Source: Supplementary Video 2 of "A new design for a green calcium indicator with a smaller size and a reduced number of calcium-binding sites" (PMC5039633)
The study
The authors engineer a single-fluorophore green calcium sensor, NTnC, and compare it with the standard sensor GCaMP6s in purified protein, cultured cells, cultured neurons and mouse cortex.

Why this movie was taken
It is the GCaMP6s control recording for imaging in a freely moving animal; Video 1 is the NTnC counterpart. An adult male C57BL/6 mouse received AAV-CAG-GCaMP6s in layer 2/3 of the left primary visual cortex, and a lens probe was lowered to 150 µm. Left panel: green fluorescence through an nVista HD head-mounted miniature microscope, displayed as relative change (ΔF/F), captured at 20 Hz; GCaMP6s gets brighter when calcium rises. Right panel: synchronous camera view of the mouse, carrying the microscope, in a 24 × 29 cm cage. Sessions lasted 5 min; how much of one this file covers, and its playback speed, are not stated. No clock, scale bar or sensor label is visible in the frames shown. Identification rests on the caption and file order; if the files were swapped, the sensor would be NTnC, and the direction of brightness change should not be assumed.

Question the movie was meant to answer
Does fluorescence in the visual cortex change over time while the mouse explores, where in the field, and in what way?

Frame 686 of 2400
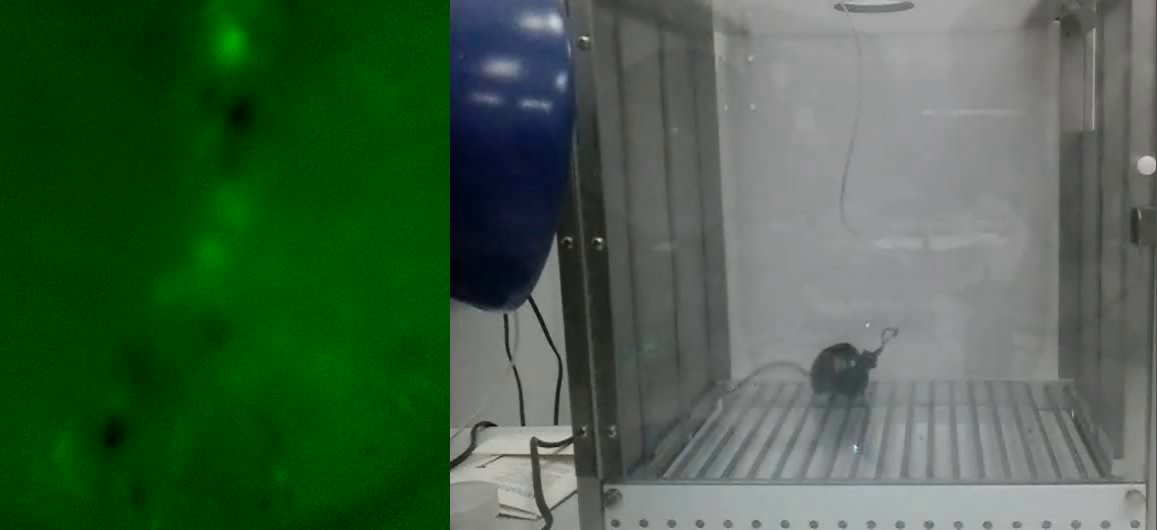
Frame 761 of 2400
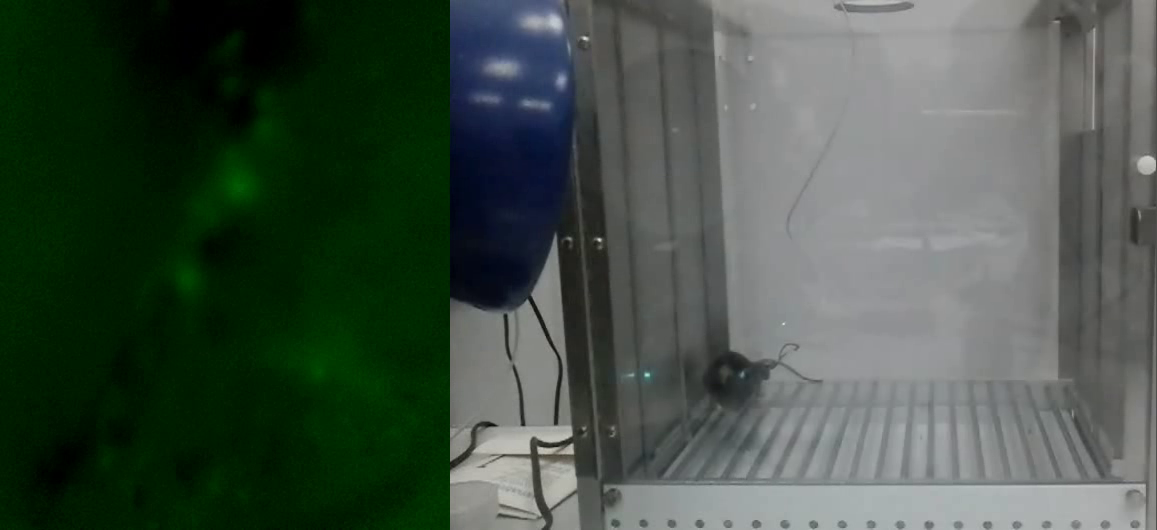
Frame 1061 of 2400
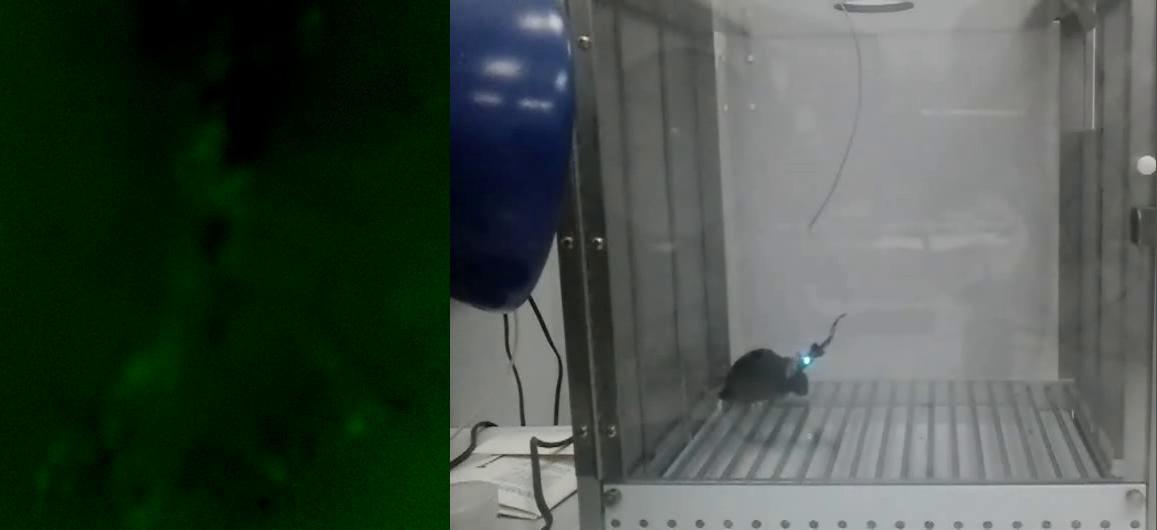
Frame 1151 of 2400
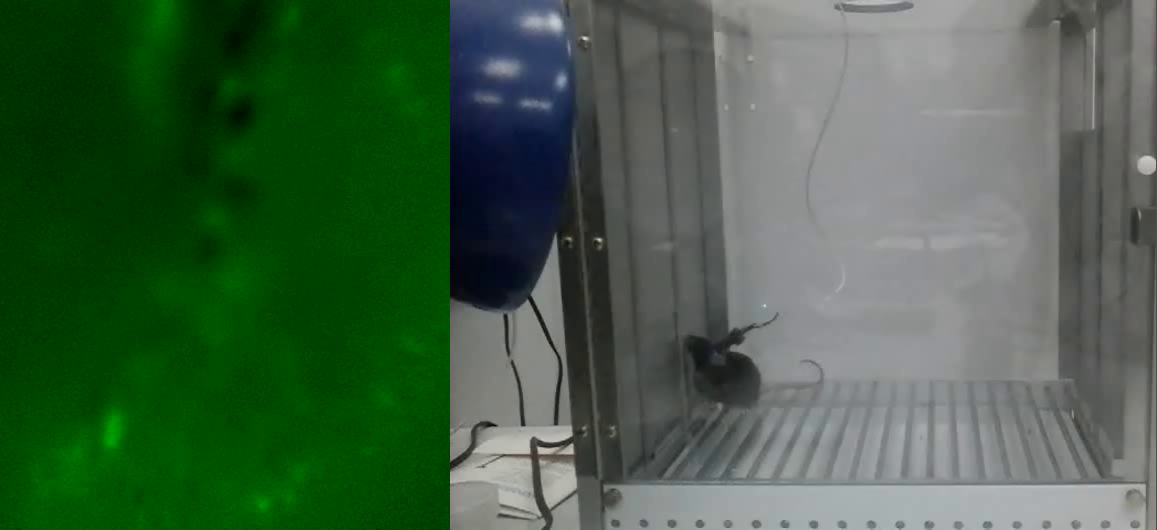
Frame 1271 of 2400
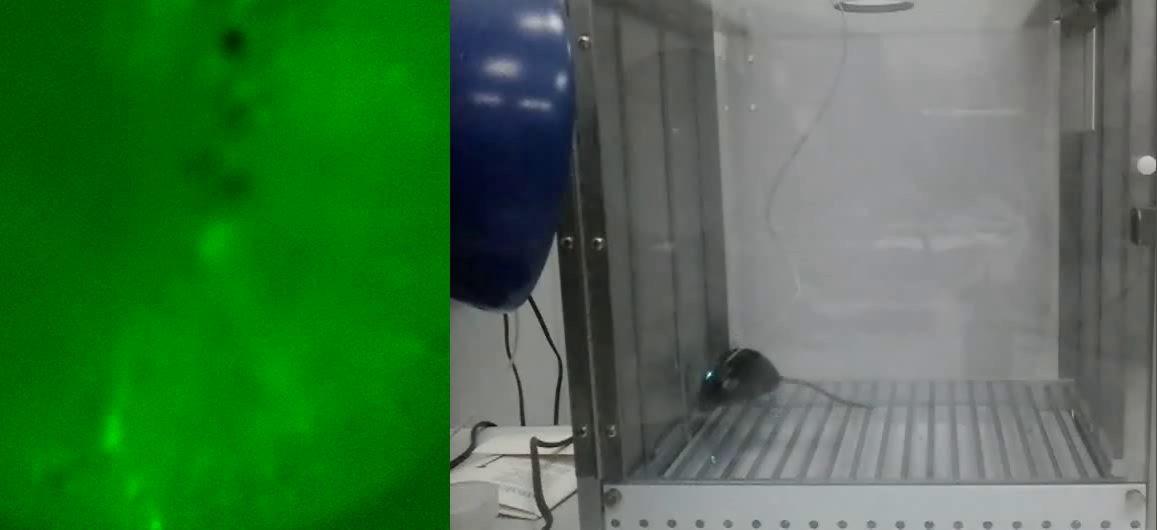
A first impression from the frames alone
One narrow structure appears as a dark slit in some epochs and a bright streak in others. Seen: a thin dark slit at 616, 685 and 2206, and a thin bright streak at 1151, 1164, 1271 and 1711, lie at nearly the same place with similar length and tilt by eye. The glow is broadly similar at 685, 1151 and 2206, so the fieldwide signal alone does not set the sign. Inference: in a ΔF/F image a dark feature can be a labelled cell or process below its own reference level, not only a vessel. The structure may be a neuron or process that is sometimes far more active and sometimes below baseline, or a bright structure moving in and out of focus. Either reading weakens the notes' use of dark gaps as fixed, non-neuronal landmarks.

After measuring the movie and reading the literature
A neuron looks dark when below its average
The dark slit and the bright streak are the same small structure, most likely one labelled neuron, which probably looks dark when quiet because the movie shows brightness relative to each pixel's own time average.

Some tests this claim needs cannot be run: the raw fluorescence, the F0 image and a calcium-insensitive marker are not in the files. Cell identity and cause are therefore inferred.

What is seen is clear. One narrow structure near the lower-left margin is a dark slit at frames 613-685 and 2197-2205 and a bright streak at 1149-1269 and 1709. The mean bright shape matches 208 of 216 clearly bright kept frames, and its inverse matches 105 of 106 clearly dark ones. Position and tilt agree, and the average maps are mirror images (r = -0.93). The slit is somewhat shorter and more variable in width. Fieldwide glow does not decide the sign (r = 0.09).

The likely explanation is ordinary. The structure brightens within about two kept frames and usually fades over dozens, as a neuron with this kind of indicator would (13 onsets). The supplement says each pixel was divided by its intensity averaged over time. Zero therefore means "average", not "silent", and a cell active for part of the session should look dark when quiet. In this movie 53 of 63 active sites swing both ways, while background sites barely move. The tight relation between floor depth and activity (r = 0.93) is largely built in by mean-centring.

Some measurements go the other way. Other sites correlate with this one, in either direction, more than chance. Around one of 13 onsets, at frame 1117, 22 of 61 other sites changed strongly. The structure also makes some quick falls (19 windows against 57 rises), and its steps relate weakly to mouse movement (r = 0.27). Axial movement may therefore contribute. It is not the favoured cause: at the jump itself, frames 1121-1129, only 1-3 of 61 other sites rose, and over all onsets their steps were ordinary (p = 0.39).

The paper's Fig. 6d shows the same field, with a narrow tilted cell filter at the mapped site. The authors probably counted this structure among their 199 cells but did not plot its trace. Supplementary Figs 17 and 18 add nothing on dark silhouettes.

The interpretation is partly supported: for this one structure, a dark feature is best read as a labelled cell below its reference, so dark gaps should not be assumed to be vessels. Moving through focus is less likely, and true suppression is untested. The nearest paper opened, PMC7815594, already documents negative deviations in labelled neurons. What remains is a worked caution, not a new finding.

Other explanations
1. Focus or axial movement (about 7%). For: free movement, only lateral registration, excess correlation with other sites, broad field change near frame 1117, broader dark widths in some frames, weak link between mouse motion and target steps (r = 0.27). Against: at the sharpest onset the other 61 sites do not step with it; across 13 onsets their step size is ordinary (0.99 vs null median 0.96, p = 0.39); consistency of their signed steps at the 7 large onsets is 0.45 against a null 95% of 0.46, high but within the null; mean signed correlation is 0.00. May well add to slow trends.
2. Lateral residual motion (about 2%). Would give paired light and dark edges; state maps are single-lobed. Consecutive shift median 0.2 px, maximum 1.2 px, measured on changing ΔF/F frames.
3. Two adjacent structures (about 3%). Inverse maps register within 3-4 px and the template counts oppose it, but the lengths differ and overlapping filters lie nearby.
4. Vessel alone (below 1%). Would not produce bright transients.
5. True suppression below tonic firing is a sub-case of the main explanation that this baseline cannot separate from quiet.

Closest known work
Nearest: PMC7815594 'Calcium Imaging and the Curse of Negativity' (passages opened): labelled GCaMP6s neurons go below baseline in zebrafish. Same: a labelled cell can go negative. Differs: inhibition during a stimulus, not quiet periods against a time-mean F0.
PMC5039633 (source; passages, Fig. 6, supplement and Supplementary Figs 17-18 opened): supplies the mean-F0 normalisation and a matching cell filter; does not discuss dark silhouettes.
PMC8032960 (passages opened): F0 choice alters event interpretation, including negative amplitudes; no dark-silhouette images in the passages read.
PMC7084697 (passages opened): same lab's later nVista work with MIN1PIPE; no comparable remark found.
Other hits in checks were seen as abstracts only. Left as new: only this one worked example, no new principle.

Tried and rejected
Rejected: fieldwide brightness as cause of the sign (r 0.09); dipolar lateral motion; a field-wide step at onsets as the general cause (p 0.39 over 13 onsets; jump-frame check).
Not settled: excess correlation with other sites and the field change around frame 1117. Mouse frame-difference at onsets lies inside the null band (2.06; 1.76-2.19), but correlates weakly with the target's steps (0.27).
Inconclusive: NTnC movie as a sign control, derivative skew median -0.06, 63% negative.
Not possible: raw F, F0 image, red marker. Playback rate unknown, so times are in frames.

